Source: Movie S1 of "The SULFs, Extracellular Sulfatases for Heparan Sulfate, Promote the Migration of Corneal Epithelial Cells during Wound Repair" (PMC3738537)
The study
The authors examine SULF1 and SULF2, extracellular enzymes that remove 6-O-sulfate groups from heparan sulfate chains, and test whether they affect corneal epithelial wound repair, using wounded mouse corneas and scratched cell monolayers.

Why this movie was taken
It is the wild-type condition of a scratch assay that also includes cells from Sulf1-null and Sulf2-null mice (other movies). Primary mouse corneal epithelial cells were grown to a confluent monolayer on a matrix-coated plate and scratched with a 10 µl pipette tip. Single panel, bright-field time-lapse, 10× objective, 37°C and 5% CO2; no fluorescent marker, so grey levels only show cell outlines and texture. The dark band in the first frame is taken to be the scratch; the frames carry no labels. The methods give one image every 15 min and monitoring for 24 h, but the file has 265 frames (about 255 distinct), which does not fit that, so the real time per frame is uncertain. No clock or scale bar.

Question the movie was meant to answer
How do wild-type cells at the scratch edges and behind them behave over time, and does the gap change?

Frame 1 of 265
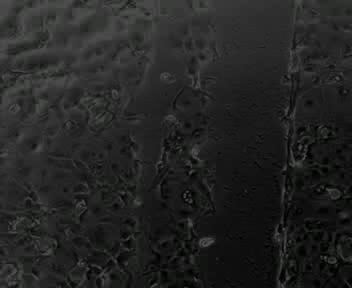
Corneal epithelial cells normally form a cohesive sheet, joined by cadherin junctions and desmosomes and anchored to matrix through integrins. In the cornea and in other epithelia, losing neighbours on one side frees cells to extend lamellipodia, grip the exposed matrix and crawl, while followers are drawn along through their junctions; proliferation contributes later. Heparan sulfate at the cell surface and in the matrix binds growth factors and other signals partly through its 6-O-sulfates. SULF1 and SULF2 remove some of these, so they can tune how cells sense wound cues. These wild-type cells, with both enzymes intact, set the baseline for the null cells.

The sheet has just been interrupted and repair is not yet evident. A wide, nearly cell-free lane separates two cell-covered areas. The cells along its right-hand margin form a straight, thick, refractile rim, probably where the tip pushed the sheet up or folded it. The opposite margin is ragged: it belongs to a narrow strip of surviving cells, with a second, narrower bare track behind it, so the tip probably cleared unevenly. Scattered rounded, bright cells are probably loosened or damaged, though mitotic rounding is possible. No broad lamellipodia are resolvable at either margin, and one frame cannot show movement.

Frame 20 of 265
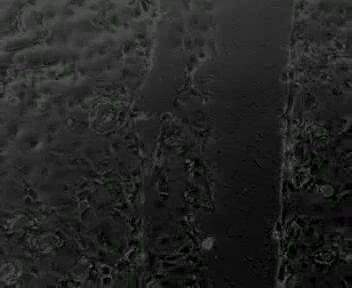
The wild-type cells behind the wound edges are already on the move, but repair of the main wound has barely begun. Its facing margins stay almost as far apart as before, and the right-hand rim makes at most a slight, uneven advance. Yet cells behind that rim drift toward it, clearly more than the rim itself moves, so followers seem to be piling up against an edge that is not yet crawling. Along its upper part the thick rim has thinned, probably because lifted or folded cells are settling and re-adhering, a likely step before they can pull on matrix.

The narrower track is changing more. The main left-hand sheet moves toward it, while the surviving strip moves less. Around its middle, cells from both sides approach each other, and a short projection from the sheet reaches nearly across. The strip is therefore living tissue that can contribute to repair, probably by crawling and spreading. The rounded cell within this track disappears early, most simply by detaching, whereas the one beside the main lane remains rounded.

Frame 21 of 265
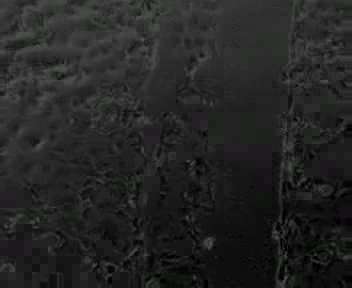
The wild-type followers take a small but coherent step toward the wound, while the leading edges hold their place. Cells across the left-hand sheet move together toward the lane, and many in the right-hand sheet move toward it from the other side. The bare lane and its debris stay put, so this is cell movement rather than a shift of the whole view. The right-hand margin keeps its position, the surviving strip still faces it, and the rounded cells beside the lane and within the right-hand sheet show no clear change. The apparent loss of cell texture is blocky compression, not flattening, death or detachment.

Followers that move before a nearly stationary edge can close the narrower track or crowd the rim without narrowing the main wound. In epithelial sheets generally, edge cells must also build and turn over integrin contacts, so net advance at a margin can lag. Thin lamellipodia cannot be resolved here, and the projection into the narrower track shows no clear further advance.

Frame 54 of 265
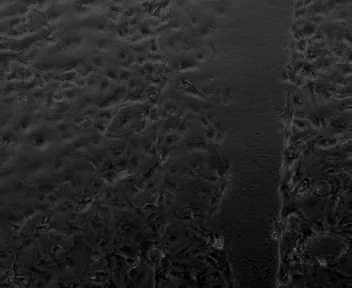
The left-hand epithelium has become one advancing sheet. Its cells have met the surviving strip and filled the narrower track, first around the middle, where the projection already reached across, then in the upper part, where a bare pocket persisted longest. This bears out the earlier idea that the track was closing first. The cells behind it travel toward the wound faster than the strip's free margin, which is what closes the track. Meeting cells probably stop crawling against each other and form new cadherin contacts, though junctions cannot be seen here.

The strip's free margin has also moved into the main lane, most clearly in its middle and lower parts, narrowing the gap. The rounded cell there moves with it, so it is probably attached to its neighbours. Joining the sheet may give the strip more followers, but it was already spreading before the track fully closed.

The right-hand margin has hardly moved, although many cells behind it keep drifting toward it. Its refractile rim may be folded or poorly attached, limiting traction and making followers gather behind it. A large oval outline appears within that sheet and shifts the same way; it could be a fluid-filled dome or a very spread cell.

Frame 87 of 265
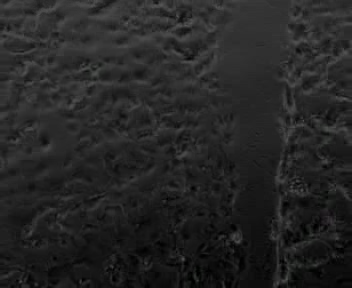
The left-hand epithelium keeps moving as a connected sheet and does most of the closing. Its margin creeps further into the lane, fastest in the lower part, where the rounded cell is still carried along. The followers are clearly travelling too: a bright feature on the old seam shifts steadily toward the wound about as far as that rounded cell, and no gap opens behind it. Cells deeper in the sheet appear to move less. This gradient fits crawling near the front, with pull passed back through junctions, though pushing from behind could contribute. The large outlined patch inside the sheet drifts the same way and shrinks, probably as neighbours close around it.

The right-hand rim advances only slightly, mostly in its upper part. Yet the oval outline behind it shifts toward the rim and flattens, so followers seem to press up behind a poorly moving edge. This supports weak traction at the rim rather than an inactive sheet. A granular, clustered body beside it may be a blebbing, dying cell.

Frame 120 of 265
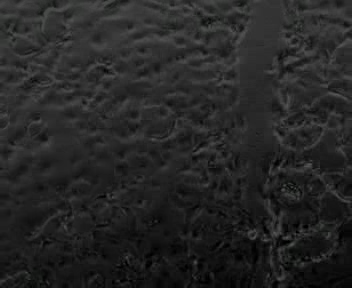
The wild-type cells are now closing the wound from both sides, and the lane is roughly half as wide as at frame 87. The left-hand sheet keeps advancing, and its upper margin, which had lagged, moves about as far as the rounded cell lower down. Cells deep in the sheet also travel toward the wound, but only about a third as far as those near the front, so the front-to-rear gradient persists.

The main change is in the right-hand sheet. Its straight rim becomes scalloped and broken as cells push into the lane, mostly through its upper and middle parts; the lower part remains more ridge-like. The weak traction inferred earlier was therefore temporary and local: edge cells have probably re-adhered and begun crawling, perhaps helped by followers pressing up behind.

Low in the lane, the rounded cell has almost reached a small projection from the opposite rim, but stable contact is not resolvable. The granular body stays compact and moves slightly with its sheet, leaving its proposed death unconfirmed.

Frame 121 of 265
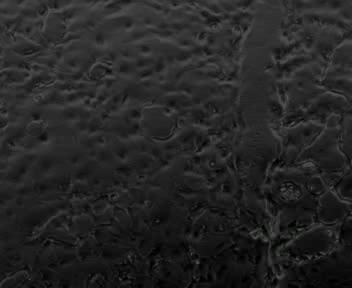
The two epithelial fronts appear to have just met at one point low in the lane. The rounded cell carried ahead of the left-hand sheet loses its ring-like outline and becomes an angular, elongated body that reaches the projection from the opposite rim. It is probably being pulled or squeezed as the edges touch, or starting to spread; a lasting junction cannot be inferred. Followers on both sides take a small step toward the lane, while most of the margins move little and the upper lane remains open.

The preceding frames repeat one coarser picture in which the ring was still complete, so the contact probably arose within one imaging interval, although coarse compression could have hidden an earlier touch. The sharper view shows large, smooth, polygonal outlines packed against one another behind the right-hand rim, which fit very spread cells better than isolated domes, although fluid-filled blisters remain possible. The granular body has a continuous rounded border around several bright inclusions. A vacuolated cell or one holding engulfed debris is therefore as plausible as the blebbing, dying cell proposed earlier.

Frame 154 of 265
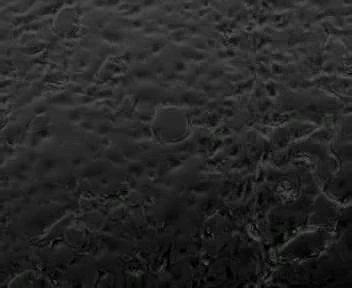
The wild-type cells close the scratch in this interval, and the two fronts now form one continuous layer across the view. Closure is not a simple zip from the low contact. Both sheets converge on the lane: they meet in the upper stretch by about frame 135 with advances from both sides, while in the middle the once-stalled right-hand sheet covers most of the remaining ground. A tapering bare pocket lasts longest there and fills from its edges by about frame 145. That recovery supports the idea that the rim's weak traction was temporary. At the low contact, the angular cell becomes rounded again, so its deformation was brief and it had not started to spread.

Left-hand followers drift steadily toward the wound throughout, including the large smooth outline, and do not visibly stop when the fronts touch. In epithelia, meeting edges normally suppress their lamellipodia and build cadherin junctions; residual tension or local spreading could explain the continued drift. A faint upper seam and a coarser lower ridge remain, so the join is probably still remodelling. Compression could hide small gaps. The layer closes without any obvious wave of rounded, dividing cells, consistent with migration and spreading as the main drivers.

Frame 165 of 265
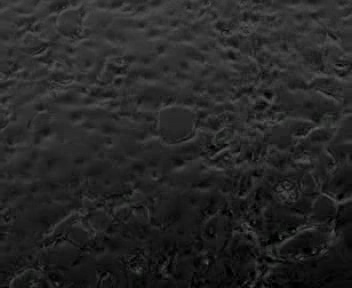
The wild-type layer stays closed and is now remodelling its join rather than covering new matrix. No gap reopens, and the straight upper seam gives way to irregular cell texture, while the lower ridge becomes less compact and more broken. Cells from the two sides are probably fitting together and flattening, although the small dark pits beside the upper seam could be deep cell borders or tiny remaining gaps.

Contact has not stopped the followers. The large smooth outline and others deeper in the left-hand sheet still creep toward the join, while some cell borders in the lower right-hand sheet shift slightly toward it from the other side. The granular body barely moves. Such convergence without a gap should crowd or reshape cells near the seam, and the large outline becomes more angular, as if neighbours were pressing or pulling on it. Residual tension or slow loss of migratory polarity could sustain this drift; bright-field cannot separate them.

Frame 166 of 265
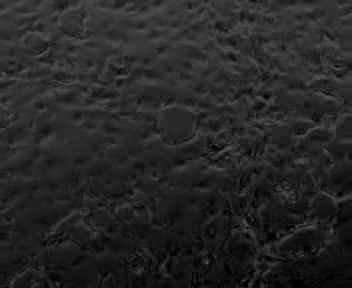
The closed wild-type layer is still converging on its join. Cells across the left-hand sheet move a small step toward it, and those in the right-hand sheet move about as far from the other side. This opposite movement cannot be a shift of the whole view and is well above the compression flicker, so it supports continued convergence after contact. Along the lower join, cells also slip along the seam toward its middle, and cells beside the upper join slip the opposite way. With no bare matrix left to cover, such inflow should crowd the middle of the join.

The overall architecture does not change in one step. No bare matrix reappears, the lower ridge keeps its broken outline, and the large smooth outline keeps its angular shape. The small dark pits beside the upper seam are still present, so they are probably real relief or cell borders rather than momentary noise, though tiny gaps remain possible. The granular body stays compact with its bright inclusions grouped inside, which leaves its identity open.

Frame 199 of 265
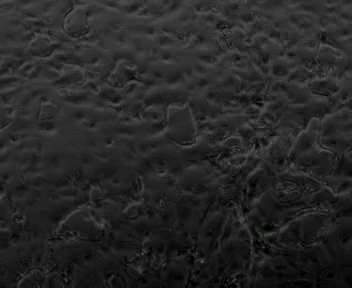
The closed wild-type layer changes its pattern of flow, with no gap reopening. Left-hand followers still creep toward the join, but cells along the lower join now stream along it toward the middle, while cells along the upper join slide down to meet them. In the lower half, the join and the left-hand cells beside it are also pushed back toward the left-hand sheet, reversing their earlier advance. The middle of the join should therefore be crowded from three directions. There, the large smooth outline narrows into a tapered polygon because its rear border moves forward more than its front one, which fits neighbours crowding in, though a collapsing blister is possible. Along the lower join, the broken ridge resolves into a thinner, more continuous border, probably as piled-up cells flatten or fit together; part of this clarity is restored image detail.

In the right-hand sheet, a small polygonal outline near the granular body fades, and a broad, smooth outline now encloses that body. The small cell may have been covered or squeezed out, or a blister may have flattened. The body flattens into a bordered oval without fragmenting, making a vacuole or engulfed debris within a spread cell likelier than the blebbing death proposed earlier, although overlap between cells remains possible.

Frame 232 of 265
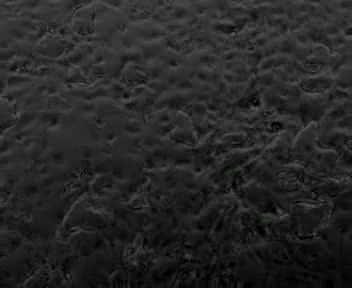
The wild-type layer stays closed, but its cells stream rather than settle. Cells along the lower join keep moving along it toward the middle and back into the left-hand sheet, faster than the deep left-hand followers, which still creep forward. The two streams meet inside the left-hand sheet, so the zone of crowding is no longer confined to the seam. The front border of the large smooth outline hardly moves while its rear border closes in, so it shrinks to a small, faint wedge. Neighbours are probably squeezing or covering a spread cell, although a draining blister fits equally well.

The join is reworked by this flow. Its thin lower border breaks up around mid-interval, so it was not the settled boundary it seemed at frame 199. Elongated oblique ridges develop near the middle, where the lower stream meets the advancing followers, probably as cells align or buckle under compression. Beside them, a small rounded outline gives way to a dark pit, which could be a deep fold, a lost cell or a tiny gap.

In the right-hand sheet, the granular body loses its oval border and becomes a lobed cluster, so the earlier preference for a vacuole or engulfed debris over a dying cell now looks too strong.

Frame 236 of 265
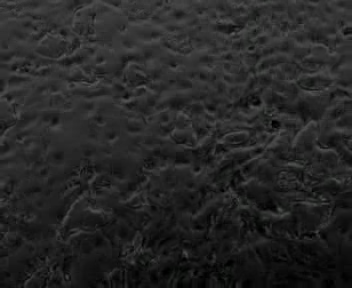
The closed wild-type layer stays continuous while cells along its lower join keep slipping along it toward the middle. This interval holds only one new picture, arriving at its last frame; the frames before it repeat the previous one, so all visible movement falls in that final step. Deep left-hand followers move much less than the lower-join cells, and not in one shared direction, so the slip is a local flow rather than a shift of the whole view.

Next to the oblique ridges, an elongated cell outline becomes a more complete oval, and the ridge beneath it looks smoother. Cells there are probably still adjusting under crowding as the stream presses from below, although sharper detail contributes. The nearby dark pit loses its ring-like interior and becomes smaller and more compact. It does not widen, which fits a fold or cell remnant being closed in by neighbours better than a gap opening under tension, but a tiny hole remains possible. The granular body keeps its lobed form without dispersing, so its identity remains open.

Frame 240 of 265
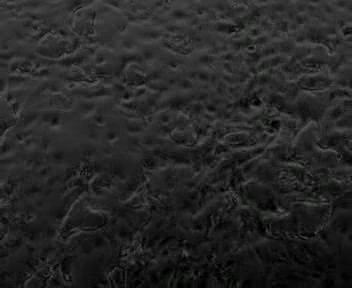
Nothing can be learned here about whether the wild-type cells are moving, because these frames repeat the picture first shown at frame 236 with progressively finer detail. The unchanged positions of the cells, the oval outline and the oblique ridges therefore do not show mechanical balance.

The finer detail does improve the anatomy. The layer is continuous, with sharper cell borders in both sheets and no bare matrix along the join. The dark pit next to the ridges proves irregular, with a curved rim below it and a small rounded outline above, so the compact shape seen at frame 236 was partly a coarse rendering. That weakens the idea that neighbours were closing it in; a fold or rounded cell remnant lodged among crowded cells is still plausible, and a tiny gap cannot be excluded. The granular body is lobed.

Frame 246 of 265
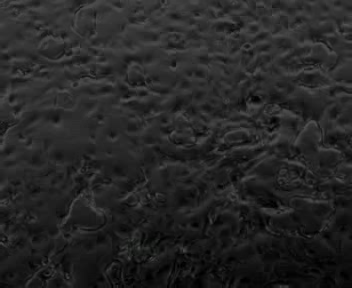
The closed wild-type layer is still flowing. Cells along the whole join, upper as well as lower, now slip toward its upper end and slightly back into the left-hand sheet, in two small steps. The right-hand sheet also moves toward the upper end, more slowly than the lower join, while deep left-hand cells move little on average. Because these regions differ, this is not just a shift of the whole view. The upper cells, which had earlier slid down toward the middle, have therefore changed direction, perhaps because the stream from below now carries them. No matrix is re-exposed.

Fresh image detail clarifies the crowded region. Above the dark pit, the small rounded outline is a closed oval with an inner ring, probably a rounded cell or shed remnant lodged among neighbours. The pit shifts slightly but does not spread; a deep fold remains likelier than a tear, though a tiny hole cannot be excluded. The oval cell and oblique ridges keep their order.

The granular body resolves into several rounded, rimmed compartments that stay clustered. These could be vacuoles, engulfed debris or fragments of a dying cell, and bright-field alone cannot decide.

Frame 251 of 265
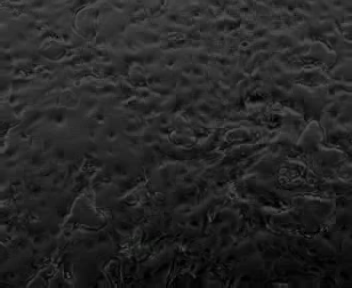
The closed wild-type layer keeps slipping along its join toward the upper end. The frames repeat one picture until the last step, where the only new picture arrives, and that step carries the lower-join cells farther along the seam than cells in the left-hand sheet. Left-hand cells move toward the join while cells along the join move slightly back against them, so crowding is still being renewed. Part of the step is shared by both sheets and may be a small stage shift, but the differences between regions are cell movement.

The layer stays continuous, with no bare matrix reappearing and no wave of rounding. The oval cell, the oblique ridges and the peaked cell outline in the right-hand sheet keep their shapes and order. The dark pit neither spreads nor closes, which again favours a fold over a tear. The small rounded body above it loses its clear inner ring in that same step, when texture also softens, so its identity as a rounded cell or remnant is no firmer. The granular body keeps its rimmed compartments clustered, with no sign of dispersal or extrusion; whether they are vacuoles, engulfed debris or dying-cell fragments stays open.

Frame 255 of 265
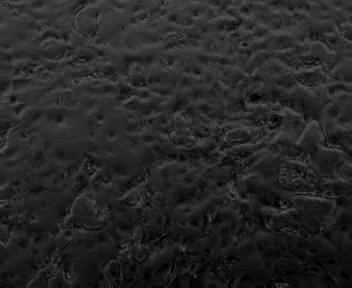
The movement of the closed wild-type layer cannot be judged here, because these frames repeat the picture first shown at frame 251 while its detail is refined. The fixed places of the oval cell, the oblique ridges and the peaked cell therefore say nothing about whether the pull from followers is balanced.

The added detail bears on structure only. The layer is continuous, with no matrix re-exposed. Fine grain builds up inside the dark pit and just above the granular body, but it is image detail rather than blebbing, cell break-up or debris release. The pit is no wider than before, so a fold remains likelier than a tear. The small rounded body above it regains a clear rim in the same place, so its fading at frame 251 was an imaging loss rather than a change in the cell or remnant. The granular body's compartments are clustered, and its identity stays open.

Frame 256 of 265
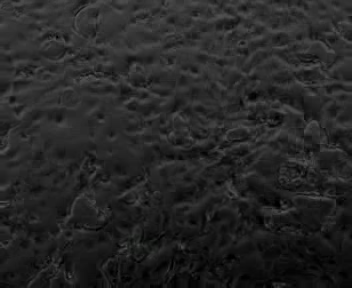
The closed wild-type layer takes another step of flow along its join. The small rounded body and a tiny ringed outline farther back shift the same way as cells all along the join, toward its upper end and back into the left-hand sheet, while deep left-hand cells barely move on average. This step is well above the flicker and continues the slip seen in each new picture since frame 241, so crowded cells are still sliding past their neighbours rather than holding place. No matrix is re-exposed.

The peaked cell seems to lose its sloping flank and narrow to a dome while its tip stays put. This is a new picture, so its outline may really have changed, but the cut follows straight compression-block edges, and rounding or retraction cannot be claimed. The dark pit looks slightly smaller, with a short dark slit beside it. Nothing spreads, so a fold remains likelier than a tear. The granular body keeps its compartments clustered, and its identity stays open.

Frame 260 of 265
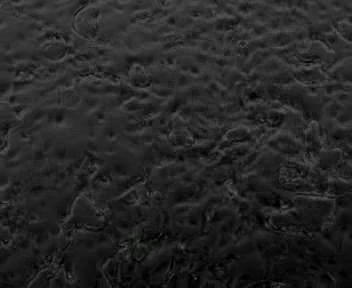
These frames repeat the picture first shown at frame 256 with finer detail, so the still positions of the dark pit, its neighbouring slit and the tiny ringed outline do not mean that the slip along the join has stopped. The wild-type layer is continuous, with no bare matrix.

The finer detail helps with the peaked cell in the right-hand sheet. Its sloping flank does not return; it is a narrow, finger-like outline with a smaller rounded lobe beside it. The narrowing at frame 256 was therefore probably more than a compression cut, although blocky edges remain. The cell may have been squeezed upright or folded between crowded neighbours, or two overlapping cells may be resolving. Its tip is where it was, so nothing suggests crawling. An arched border also becomes visible between the oval cell and the peaked cell as detail returns, so its appearance here is not a cell rising or spreading during these frames. The granular body's compartments remain clustered, without signs of extrusion.

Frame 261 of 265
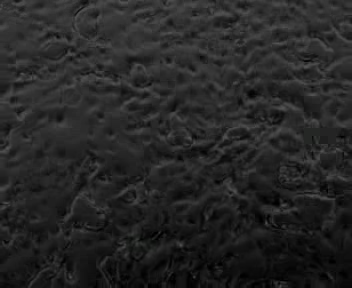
The closed wild-type layer continues to flow along its join. Cells there, and the dark pit, its slit and the tiny ringed outline among them, shift together toward the upper end of the join and slightly back into the left-hand sheet. Cells along the join move two to three times as far as those deep in the left-hand sheet, so a shift of the whole view cannot account for it. This is the same direction as in each recent new picture, so the drift is sustained. No matrix is re-exposed, so the cells slide and crowd without tearing apart.

The peaked cell in the right-hand sheet has not burst or detached. Its rounded tip persists in place, while its body is replaced by flat, straight-edged compression blocks. The same area lost detail at frame 256, so the finger-like form and side lobe seen at frame 260 are less secure evidence of squeezing or folding. A small pocket-like outline lower in the layer gains a clearer border, probably as image detail returns. The pit does not widen, and the granular body keeps its clustered compartments.

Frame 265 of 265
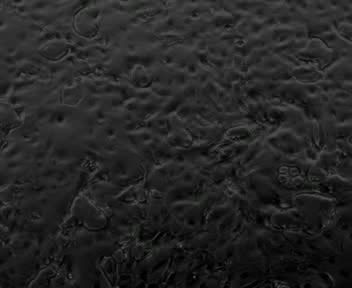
The movie ends with the wild-type layer closed and no matrix re-exposed, but not at rest. These last frames repeat the picture first shown at frame 261, so their stillness says nothing about the cells; every new picture up to that one still showed flow along the join. In the last step the same picture is redrawn with fresh detail. Clearer polygonal outlines in the left-hand sheet, and a polygonal outline between the oval cell and the peaked cell, were therefore already there and are not a burst of spreading; they probably mark very spread cells.

The redrawn peaked cell has a narrow, tapering outline, which supports the finger-like form doubted at frame 261, although the side lobe is not clearly recovered. Squeezing, folding or cell overlap remain possible. The granular body shows several smooth-rimmed compartments, still clustered, so its identity stays open.

Overall, wild-type cells closed the gap by sheet advance from both sides, then kept flowing and crowding along the join. This sets the baseline, but only comparison with the null cells can show what SULF1 or SULF2 contributes.

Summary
Corneal epithelial cells repair a gap as a joined sheet: edge cells grip exposed matrix and crawl, and followers move with them through cell junctions. Heparan sulfate, edited by SULF1 and SULF2, can tune the signals guiding this, but neither is visible here.

At frame 1 a bare lane separates the right-hand sheet from a surviving strip, with a narrower bare track behind the strip. Followers on both sides drift toward the wound from the first frames. By frame 54 the track has filled and the left-hand epithelium advances as one sheet. The thick right-hand rim stalls until after frame 87 while its followers gather behind it, then breaks up and advances. By frame 120 the lane is about a third of its starting width. The fronts touch low in the lane around frame 121, and the last middle pocket fills by about frame 145. The layer then keeps flowing: left-hand followers slow gradually but still creep, while cells along the lower join stream along it toward the middle and back into the left-hand sheet. Late in the movie (from about frame 241) cells along the whole join move toward its upper end. The flow continues to the last new picture at frame 261. Each picture is held for five frames, giving 53 pictures. At the stated 15 min each, the movie would span about 13 h and closure would take about 7 h, but that interval does not fit the stated 24 h, so real speeds stay uncertain.

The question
The movie answers this clearly for behaviour and closure in this field, but only partly for rate and mechanism. Edge cells on both sides advance while staying connected to their sheets. The left front moves early and the right front late (frames 54, 87, 120). Cells behind the edges move from the start, more near the front than deep in the left-hand sheet, as in other epithelial sheets (PMC5990758), and do not stop after contact. The gap narrows, closes by about frame 145 and does not visibly reopen, although compression could hide tiny holes. Lamellipodia, junctions and division cannot be scored reliably. In the Sulf1-null and Sulf2-null movies, which use the same picture spacing, part of the gap is still open at frame 155 and it is closed by frame 200. Starting widths and edges differ, and one field each cannot establish what either SULF contributes.

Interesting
1. The closed layer does not come to rest. Mean forward drift deep in the left-hand sheet falls to about a third of its rate at closure, but cells along the join slide along it and partly reverse direction. The flow is fairly certain because neighbouring regions move differently; its cause is not. Residual polarity, tension or pressure from crowded cells could drive it. Traction-force imaging, labelled E-cadherin and laser cuts behind the seam would test these.

2. The right-hand rim stalls while cells behind it drift toward it, then advances. Folded edge cells may need to re-adhere before pulling. The delay is clear; the mechanism is a guess. Imaging paxillin and actin, and comparing scratches with lift-off barriers that leave edges unfolded, would help. Such edge variation could also confound comparisons between genotypes.

3. Smooth outlines form within the sheets, and the large left-hand one shrinks as its rear border closes in near the meeting streams. It could be a spread cell being squeezed or covered, or a draining fluid dome, which would imply ion transport. The shrinkage is fairly certain; its identity is open. Confocal stacks with a membrane dye would distinguish these, and ouabain would test whether ion pumping supports a dome.

